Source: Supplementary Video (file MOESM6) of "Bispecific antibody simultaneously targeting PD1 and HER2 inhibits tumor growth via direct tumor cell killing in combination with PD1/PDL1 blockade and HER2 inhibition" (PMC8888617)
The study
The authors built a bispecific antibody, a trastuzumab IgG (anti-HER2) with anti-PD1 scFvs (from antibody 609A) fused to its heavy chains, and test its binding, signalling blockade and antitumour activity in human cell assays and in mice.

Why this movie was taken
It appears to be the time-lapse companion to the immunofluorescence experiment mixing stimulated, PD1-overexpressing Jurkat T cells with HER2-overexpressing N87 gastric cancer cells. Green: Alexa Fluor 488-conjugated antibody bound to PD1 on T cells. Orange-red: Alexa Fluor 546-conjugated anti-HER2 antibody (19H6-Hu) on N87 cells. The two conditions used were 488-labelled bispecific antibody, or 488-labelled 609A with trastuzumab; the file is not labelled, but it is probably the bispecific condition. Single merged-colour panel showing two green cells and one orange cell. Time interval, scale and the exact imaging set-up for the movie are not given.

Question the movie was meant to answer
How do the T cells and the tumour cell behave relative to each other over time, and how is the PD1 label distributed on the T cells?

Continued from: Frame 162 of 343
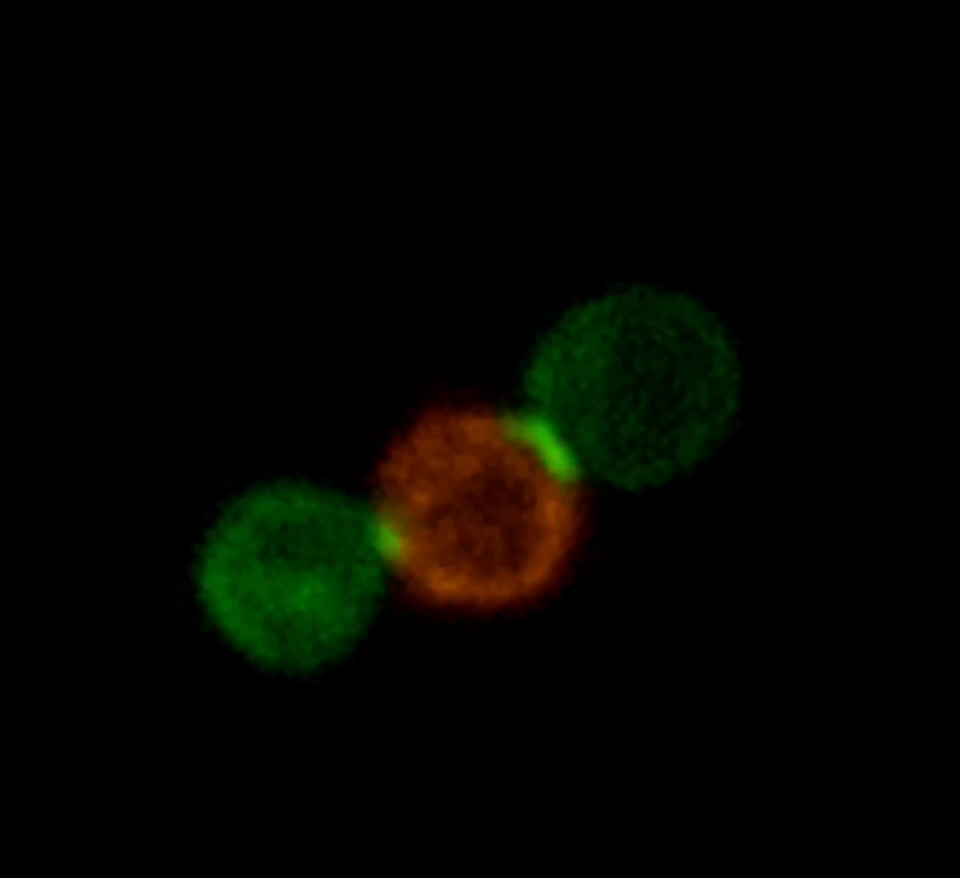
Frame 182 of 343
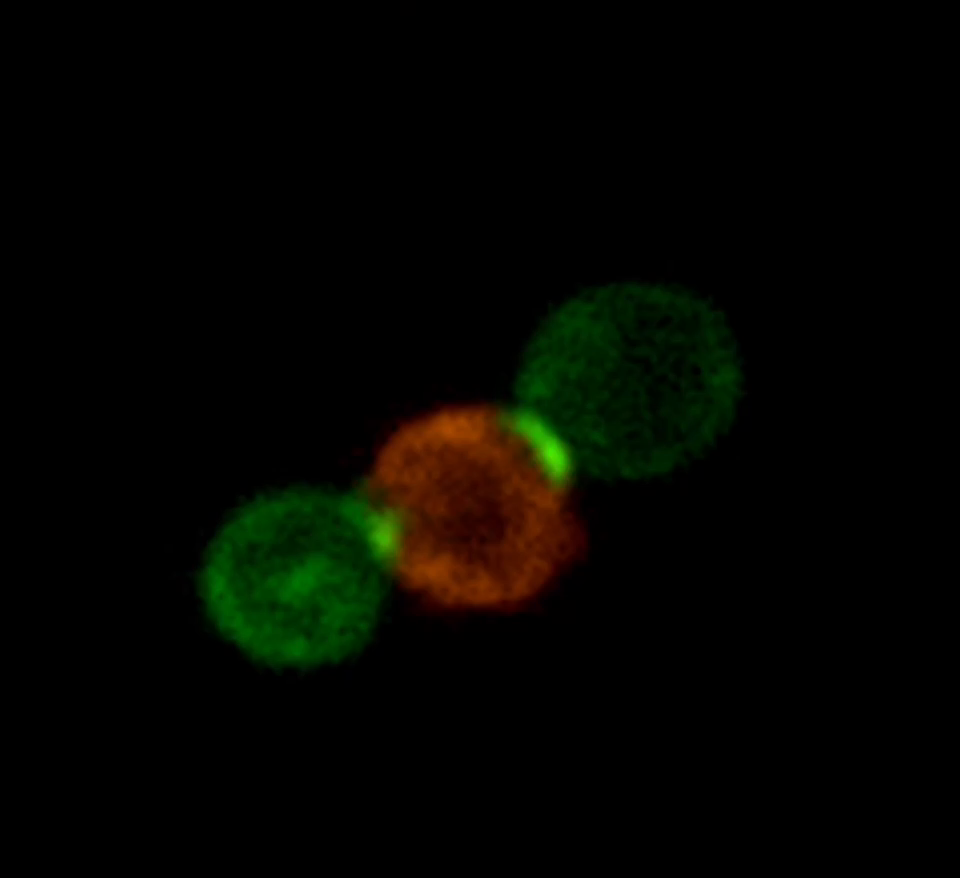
The second T cell is now widening its hold on the N87 cell, in one step after a held image. Its edge next to the PD1 spot extends along the tumour surface, and the spot grows larger and brighter, so the narrow touch is becoming a short interface. This repeats the first T cell's earlier sequence from spot to band, as expected if bispecific bridges to HER2 spread outward from an initial touch, although actin-driven spreading could help. Its rim and central patch sharpen again, so the earlier diffuse look was probably focus; the patch may be internalised antibody.

The first T cell's PD1 band brightens and becomes smoother without clearly lengthening, which fits denser PD1 packing within an established contact.

The N87 cell bulges weakly on its free side, possibly a bleb or an out-of-focus part of the cell. HER2 brightens beside the contacts but is about a quarter to a third dimmer within them than on the free rim. PD1 is therefore gathering without HER2 recruitment; rotation, a tilted interface or local HER2 loss could each lower the signal there.

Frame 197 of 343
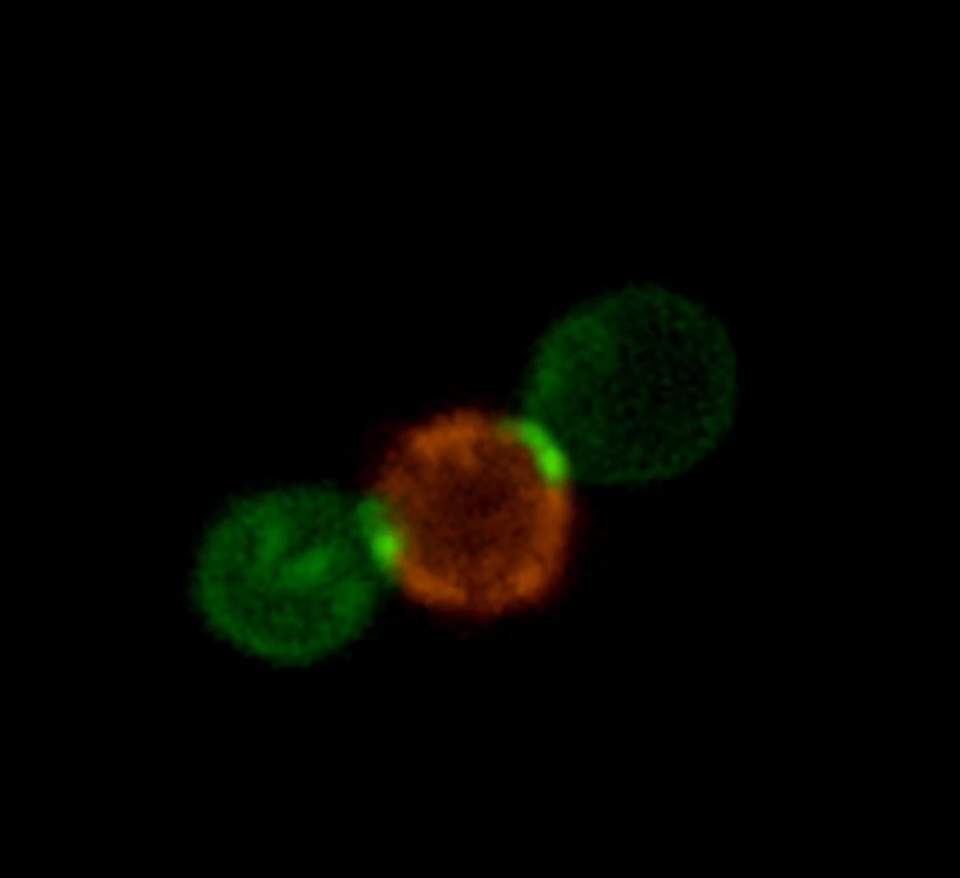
The second T cell is now converting its PD1 spot into a short band, in one step that then holds. The spot becomes brighter and more PD1-rich, and a dimmer arm runs from it along the N87 surface, while label over much of the T-cell body weakens slightly. Gain at the contact alongside loss elsewhere fits PD1 diffusing in and being trapped by bispecific bridges to HER2, as at the first contact, though active transport could contribute. Its inner label now appears as two patches, which suits internalised antibody in separate compartments, or a membrane fold seen at a different focus.

The first T cell keeps its band at about the same length, but no brighter and less even, so the denser packing I suggested earlier is not reinforced; the contact may be near its limit.

The N87 cell loses its free-side bulge and becomes rounder, consistent with bleb retraction or a focus change. HER2 strengthens along that free side again, arguing against lasting recruitment toward the T cells.

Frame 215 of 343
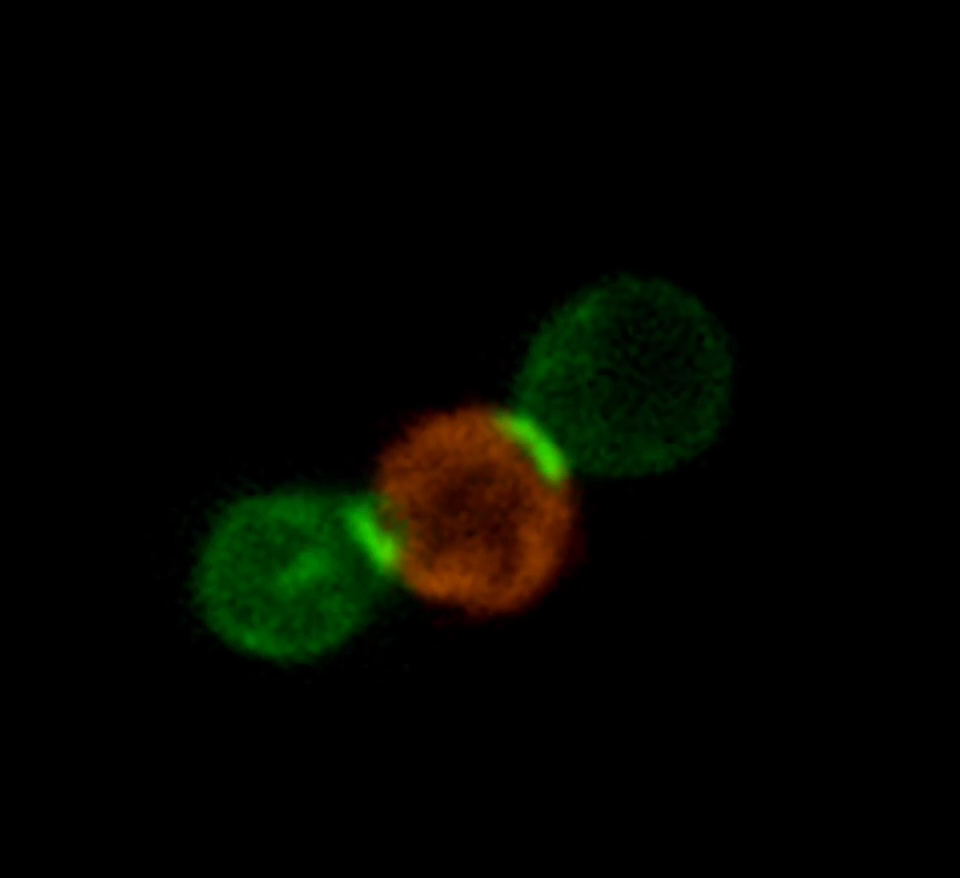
The second T cell has now turned its spot-and-arm contact into a continuous PD1 band, in one step that then holds. The formerly dim arm brightens to nearly match the spot, and the T cell's near side broadens toward the N87 cell, so more membrane is being brought into the interface. Both contacts have now gone from spot to band, which fits bispecific bridges to HER2 spreading from a first touch, probably helped by cortical deformation. Label over both T-cell bodies also rises here, by about 5-10%, so part of the contact gain is probably focus, but the contacts gain far more, about a fifth at the first and two fifths at the second. Weak PD1 label just on the tumour side of the second band suggests the membranes overlap at a tilt, though antibody passed to the tumour cell is possible.

The first T cell's band is again smooth, bright and slightly longer, so its earlier unevenness was probably focus, and I was too quick to suggest the contact was near its limit.

HER2 becomes more even around the N87 cell, losing the patch between the two contacts without gathering at either. PD1 is still the receptor that visibly redistributes.

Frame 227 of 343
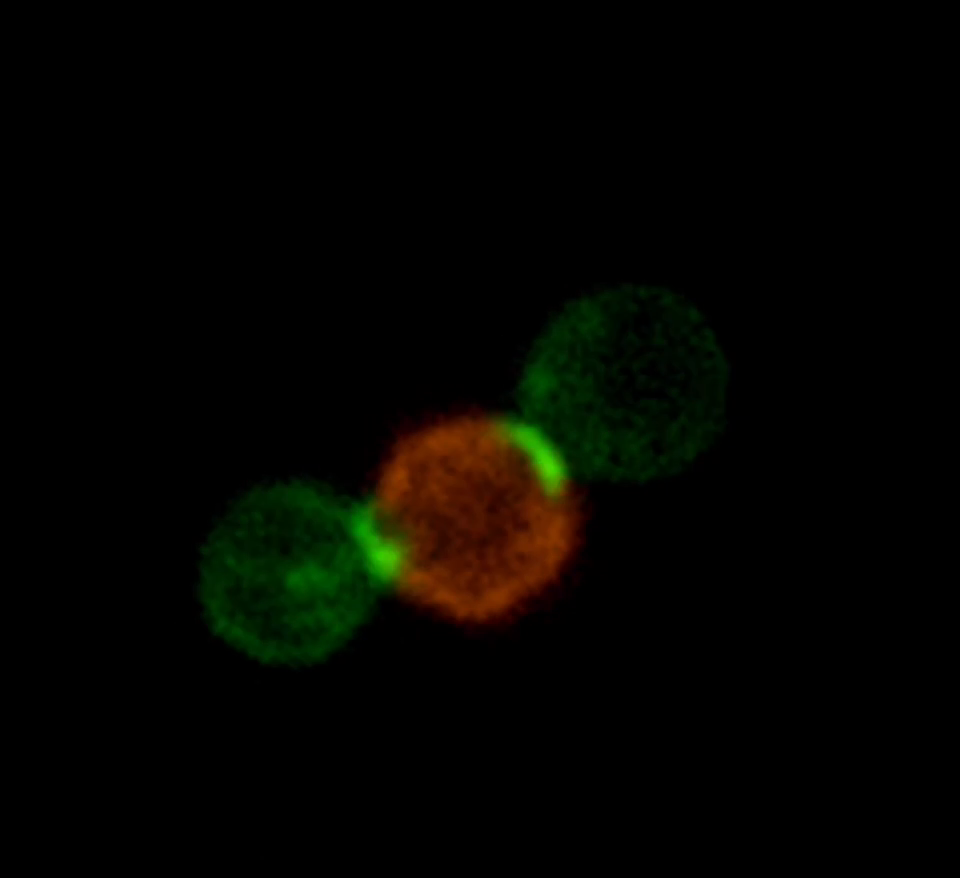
Both T cells keep PD1 captured at the N87 cell while label over their bodies falls sharply, in one step that then holds: by about a quarter over the first T cell and nearly half over the second, but by only about a tenth at each contact. HER2 brightness does not change, and the second cell's label had been steady for several images, so gradual bleaching fits poorly; a focus shift could lower the bodies, or label could have moved or been lost. The persistence of the contacts fits PD1 held by bispecific bridges to HER2. What remains in the second T cell lies mostly in its contact-facing half, including the inner patch.

This T cell rounds up and draws in its broadened near side, probably through cortical tension, yet its contact holds. Its band becomes uneven again, with a larger bright spot at one end that presses into the tumour edge and a dimmer arm. The even band and broadening I read as spreading were therefore partly transient or focal.

The first T cell's band stays about as long and nearly as bright. A faint PD1 patch appears on its rim just outside the contact, perhaps a cluster not yet captured, a membrane fold or internalised antibody. HER2 remains fairly even around the N87 cell, with no matching accumulation at either contact.

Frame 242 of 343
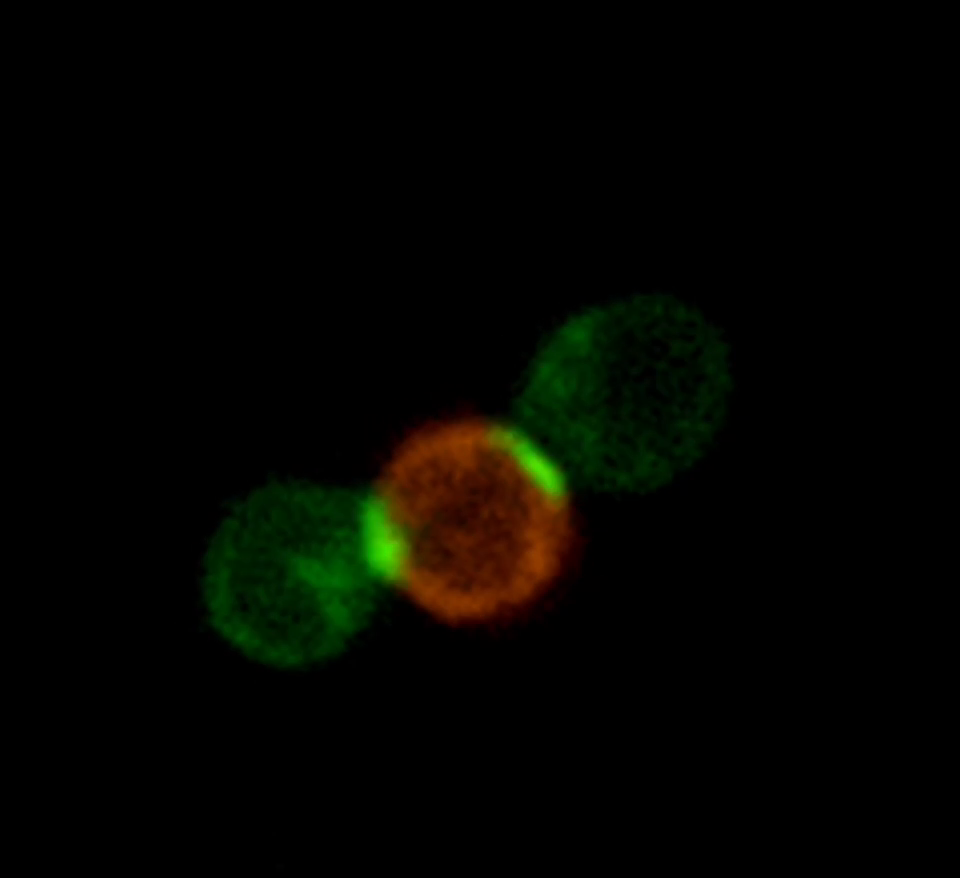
The second T cell presses onto the N87 cell again and thickens its PD1 band, in one step that then holds. Its near side broadens into a shoulder against the tumour surface, and the dim arm fills in until the whole band is bright, though still strongest at one end. The near side has now flattened, drawn back and flattened again while captured PD1 stayed put, which suggests a fluctuating cortex over a contact held by accumulated bridges to HER2. Its inner label shifts and widens toward the contact. Internalised antibody could be moving with endosomes that gather behind the interface, as in other T-cell synapses, but a focus change could do the same.

The first T cell tapers toward the tumour cell and its band straightens, as expected if adhesion pulls on a soft cortex. Its rim patch blurs into a diffuse zone, making a discrete PD1 cluster less likely. HER2 forms a clearer rim, probably through focus, without enrichment at either contact.

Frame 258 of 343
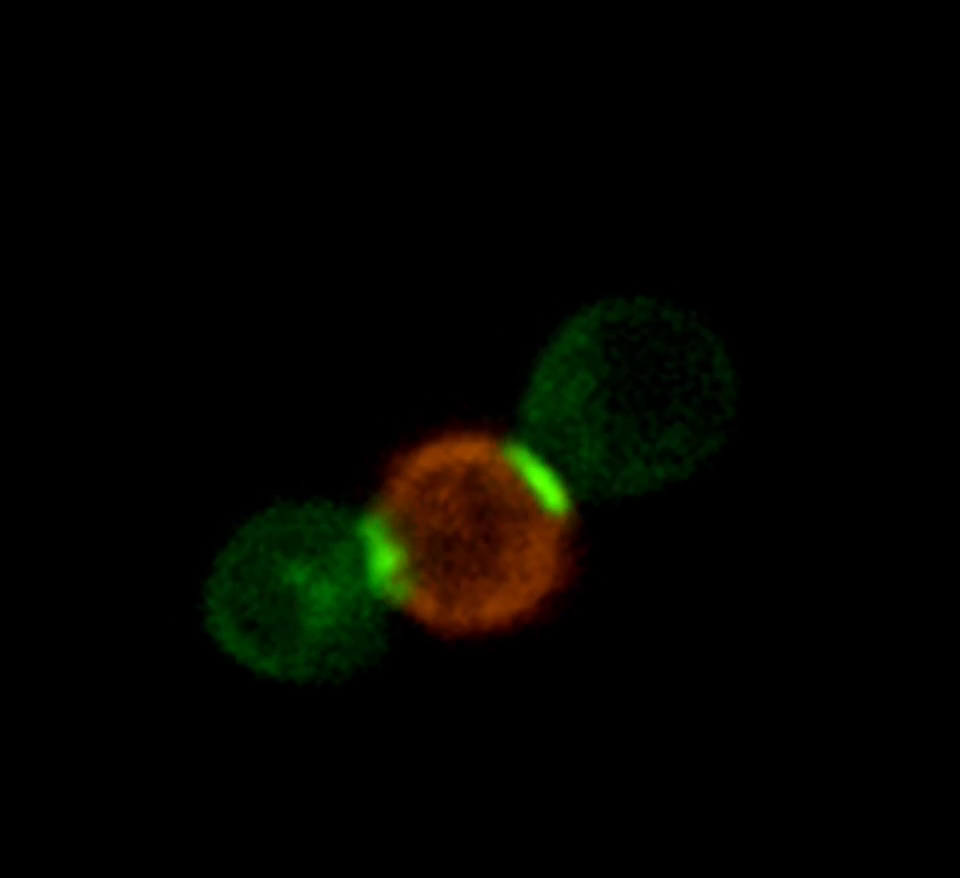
The two contacts now behave differently in one step that then holds: the first T cell packs its PD1 into a brighter, more even, straighter band, while the second T cell's band becomes dimmer and patchy. The N87 cell shifts together with the second T cell, but the first T-cell body stays almost in place, so its band travels with the tumour surface. This fits PD1 held across the gap by bispecific bridges to HER2 while the softer T-cell body deforms, although a small pivot of the cells could look similar. The band's fainter end disappears, perhaps through compaction or a more edge-on view.

The second T cell's strongest PD1 patch now lies mid-contact, with a weak tail overlapping the tumour edge. The full band I described last time was therefore partly transient or focal; tilt probably contributes, and local bridge loss is possible. Its inner label stays toward the contact but becomes more diffuse. HER2 still gathers at neither interface.

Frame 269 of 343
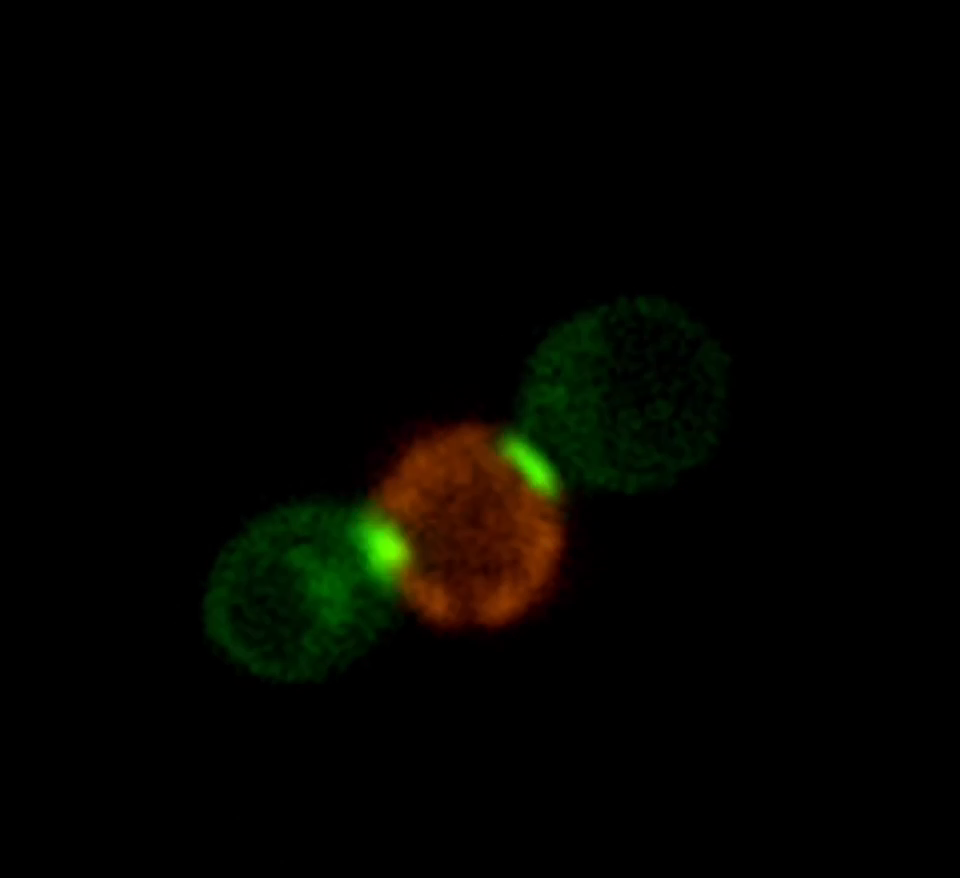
The second T cell now draws its patchy PD1 band into a compact, brighter spot that indents the N87 cell's HER2-labelled edge. The weak tail disappears and the contact gains about a tenth, while label over the cell's far side falls by about a fifth. This fits PD1 already in the contact coalescing and more being captured, although a steeper view of the interface would also shorten and brighten it. The local bridge loss I allowed last time is therefore less likely. This T cell also elongates toward the spot, as a soft cortex would if adhesion held it at a small patch. Its inner label is now about twice as strong in the contact-facing half as in the far half.

The N87 cell shifts part of the way back, and the first T cell's PD1 band stays with its surface while that T-cell body moves little. This again fits PD1 anchored to the tumour surface, probably by bispecific bridges to HER2. The band is shorter and about a fifth weaker, perhaps through tilt. HER2 becomes patchier on the tumour cell's free side, away from both contacts, so it still does not follow PD1.

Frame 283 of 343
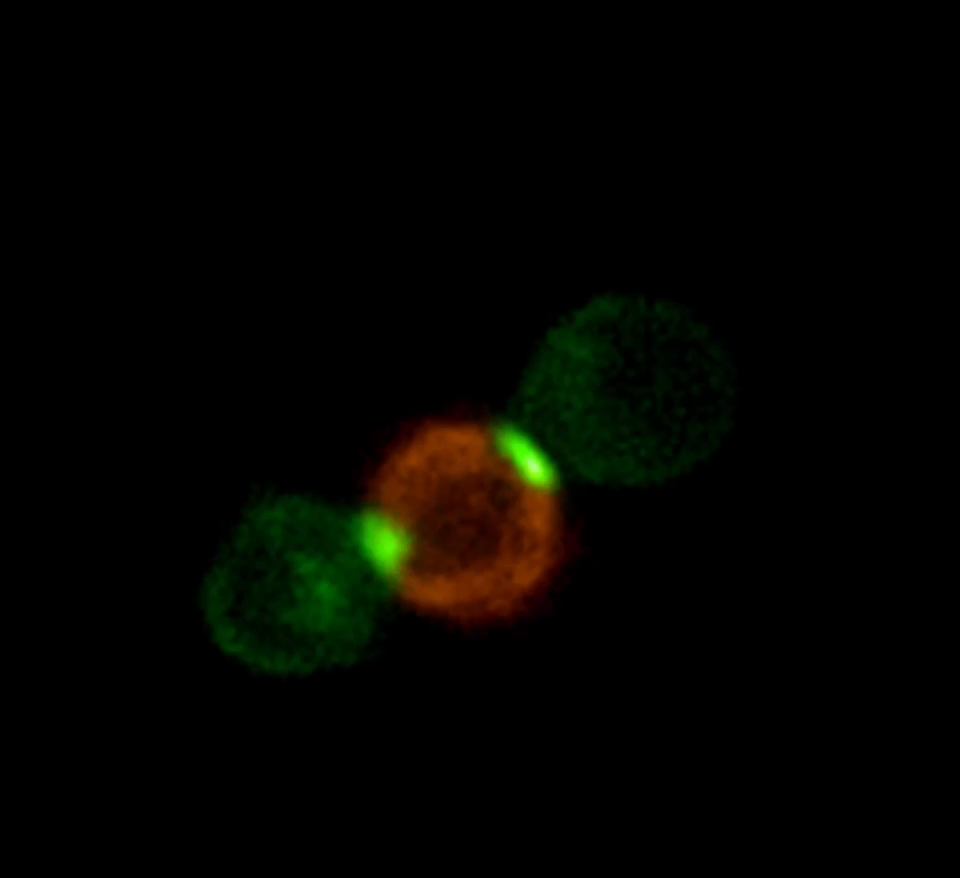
The first T cell's PD1 contact strengthens while the second T cell's cluster weakens, each by nearly a fifth, in one step after a held image. The first T cell's band brightens to an intense core near one end, but the display is at its ceiling there, so the core's sharpness should not be over-read. Label over its far side is already very low and does not fall further. Bleaching alone could not brighten the band, so PD1 trapping by bispecific bridges to HER2 still fits, but without a matching loss from the body, sharper focus on the interface explains the gain as well. Opposite changes at the two contacts would also follow if the linked cells tilted. This T cell tapers slightly more toward the band, as a soft cortex held at a small adhesion would.

The second T cell becomes rounder, drawing its side away from the N87 cell beyond the contact, probably through cortical tension or rotation. Its PD1 spot holds but is dimmer and more even, so the coalescence I favoured last time was at least partly transient or a matter of tilt. Its inner label becomes fainter but stays on the tumour-facing side.

HER2 forms a more continuous rim around a darker interior, probably because the focal plane now cuts nearer the N87 cell's middle, and neither contact shows clear matching HER2 enrichment.

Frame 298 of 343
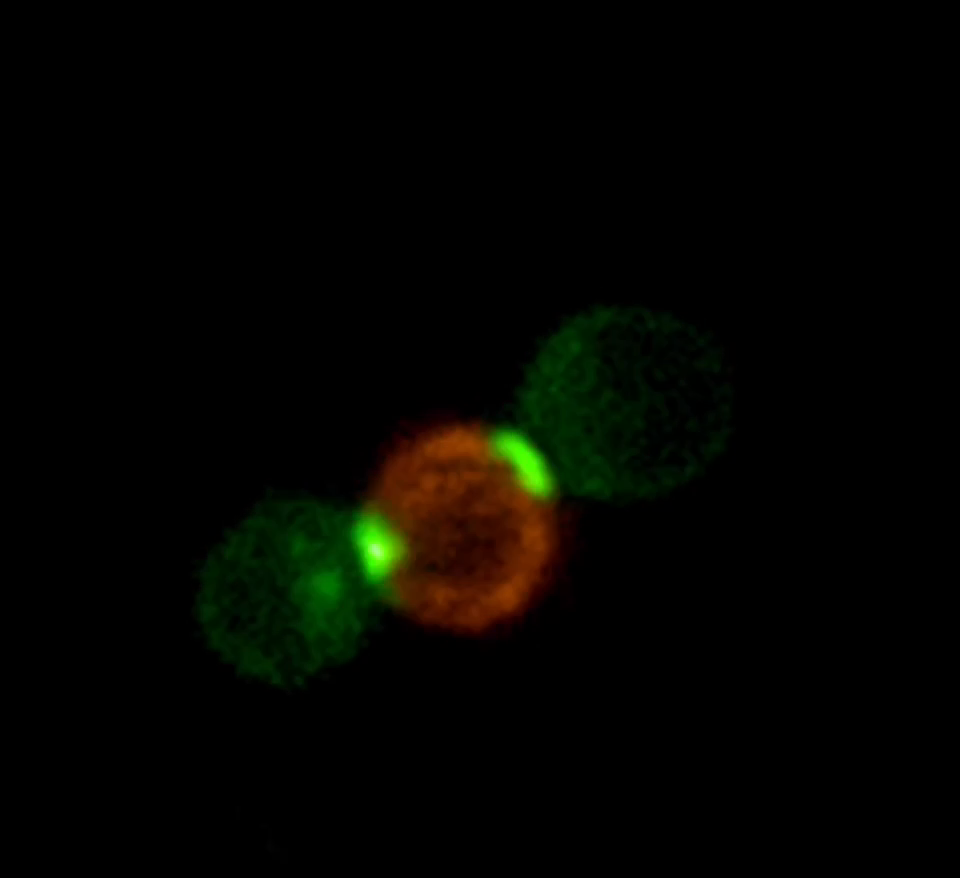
Both T cells now show more PD1 at their contacts with the N87 cell, in one step after a held image. The second T cell's spot gains an intense core, and the contact as a whole gains about a quarter while label over its far side weakens slightly, which again fits trapping by bispecific bridges to HER2. A faint tail along the tumour edge could be the start of a wider contact or blur. Its inner label condenses into one compact patch behind the interface, as clustered endosomes carrying antibody might, though it has sharpened and blurred before.

The first T cell rounds up, so the taper I described last time was transient. Its intense core disappears, but the band lengthens slightly and carries nearly a fifth more PD1 label in total, so the core was mostly a display effect and not a peak of capture that has now been lost. The two contacts brightened alternately over the last few steps, which rocking of the linked cells through the focal plane could explain. Now they brighten together, so rocking is a weaker explanation for this step, and continued capture or a common focus change fits better. HER2 becomes patchier, without clear enrichment at either contact.

